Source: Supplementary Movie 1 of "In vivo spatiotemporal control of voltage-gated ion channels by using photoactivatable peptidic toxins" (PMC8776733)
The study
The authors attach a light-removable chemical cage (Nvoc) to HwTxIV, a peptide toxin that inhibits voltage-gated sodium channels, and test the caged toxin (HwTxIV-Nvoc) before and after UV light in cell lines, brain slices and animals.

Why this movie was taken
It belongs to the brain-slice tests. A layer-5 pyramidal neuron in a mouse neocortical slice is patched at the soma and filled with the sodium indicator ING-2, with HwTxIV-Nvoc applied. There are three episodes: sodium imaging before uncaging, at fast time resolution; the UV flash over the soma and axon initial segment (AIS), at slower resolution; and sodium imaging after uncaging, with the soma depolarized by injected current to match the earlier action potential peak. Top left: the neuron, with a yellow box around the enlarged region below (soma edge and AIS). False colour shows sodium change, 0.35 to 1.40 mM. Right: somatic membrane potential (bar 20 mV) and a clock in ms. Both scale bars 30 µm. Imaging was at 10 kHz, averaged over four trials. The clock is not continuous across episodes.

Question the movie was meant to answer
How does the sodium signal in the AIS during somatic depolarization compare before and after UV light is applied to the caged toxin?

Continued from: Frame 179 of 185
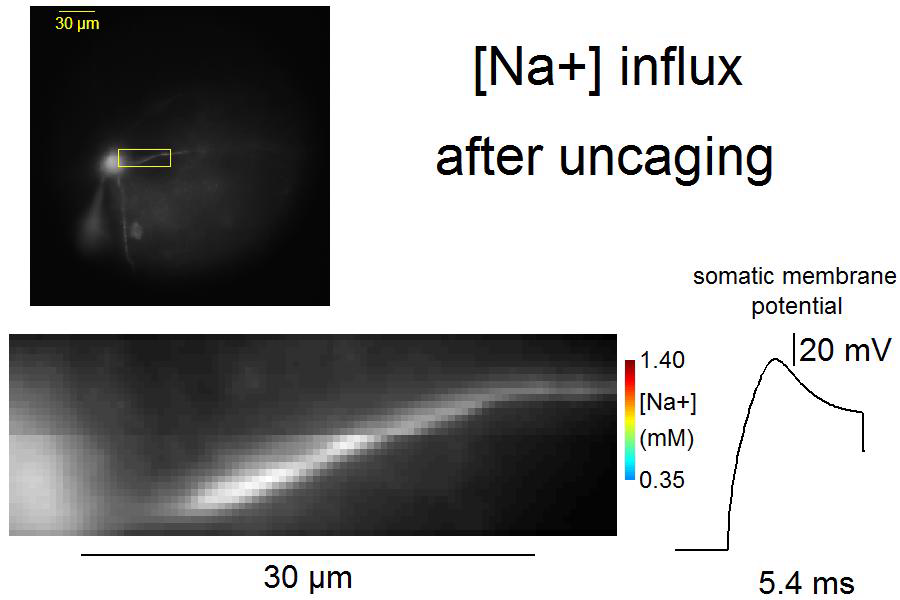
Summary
The layer-5 neuron fires because densely packed voltage-gated sodium channels in its AIS open on depolarization, and the thin AIS then accumulates sodium. Before uncaging, the soma ramps from about 1.4 ms, breaks sharply into a spike at about 2 ms and peaks near 115 mV above rest at about 2.6 ms. AIS sodium first passes the 0.35 mM floor in patches at 1.9 ms, keeps rising during repolarization, nears the 1.40 mM ceiling by 4.2 to 4.6 ms and stays there to 6 ms, with a short middle stretch filling last. Caged toxin therefore leaves enough channels working for a full spike.

In a separate episode, UV lights the soma and proximal axon from 0 ms to about 500 ms, which should free HwTxIV. The cell keeps its gross structure to 780 ms, as seen in the overview only, because the enlarged AIS view is a still. Block is not measured here, and at micromolar concentration binding probably takes tens of seconds (PMC3691182).

After an undisplayed interval, injected current takes the soma to a similar recorded peak at about 2.9 ms. The voltage falls once the current apparently stops at 5.4 ms, to about 15 mV above rest at 6 ms, and no AIS sodium rise reaches the floor at any time. Freed HwTxIV has probably trapped voltage sensors at rest.

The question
The movie answers the comparison clearly for this neuron: before UV most of the AIS gains about 1.40 mM, possibly more (frames 24 to 61), whereas after UV it gains less than 0.35 mM anywhere through 6 ms (to frame 185), despite a similar recorded somatic peak and a longer depolarization. Where the earlier load neared the ceiling, that is a loss of roughly three-quarters or more; complete block is not shown, because smaller entry is hidden.

It answers the cause only partly. Block by freed toxin is the likeliest explanation, but a UV-only control is absent and AIS voltage was not measured. The somatic match is also uncertain: the trace jumps about 24 mV when current starts and about 23 mV when it stops, so pipette error may put the true peak nearer 95 mV. That would still be a large depolarization.

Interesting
1. Much of the AIS sodium arrives after the somatic peak (2.7 to 4.6 ms). Incompletely inactivated channels may make spikes energetically costly; other work in these neurons also describes a slower, non-inactivating part of AIS sodium entry (PMC10904771). I am moderately confident, since indicator lag could contribute. Pairing faster-calibrated sodium imaging with AIS voltage imaging would test this.

2. The proximal AIS leads at 2.3 ms, the middle and distal stretches climb by 3.4 ms, and the proximal part catches up by 3.8 ms. Channel types with different kinetics, such as Nav1.2 and Nav1.6, could differ in late entry, but confidence is low given the noise and clipping. Rates from unclipped data in Nav1.2- or Nav1.6-deficient neurons would help.

3. After UV, sodium falls below the floor along the whole AIS, while the soma still sags from its peak to about 85 mV above rest. Toxin may silence both channel types, which are each sensitive to HwTxIV in expression systems (PMC8722715), yet spare potassium channels. I am moderately confident of the first and less sure of the second, because changing injected current could shape the sag. Voltage-clamp recording of potassium currents before and after uncaging, plus subtype-specific toxin tests, would check both.

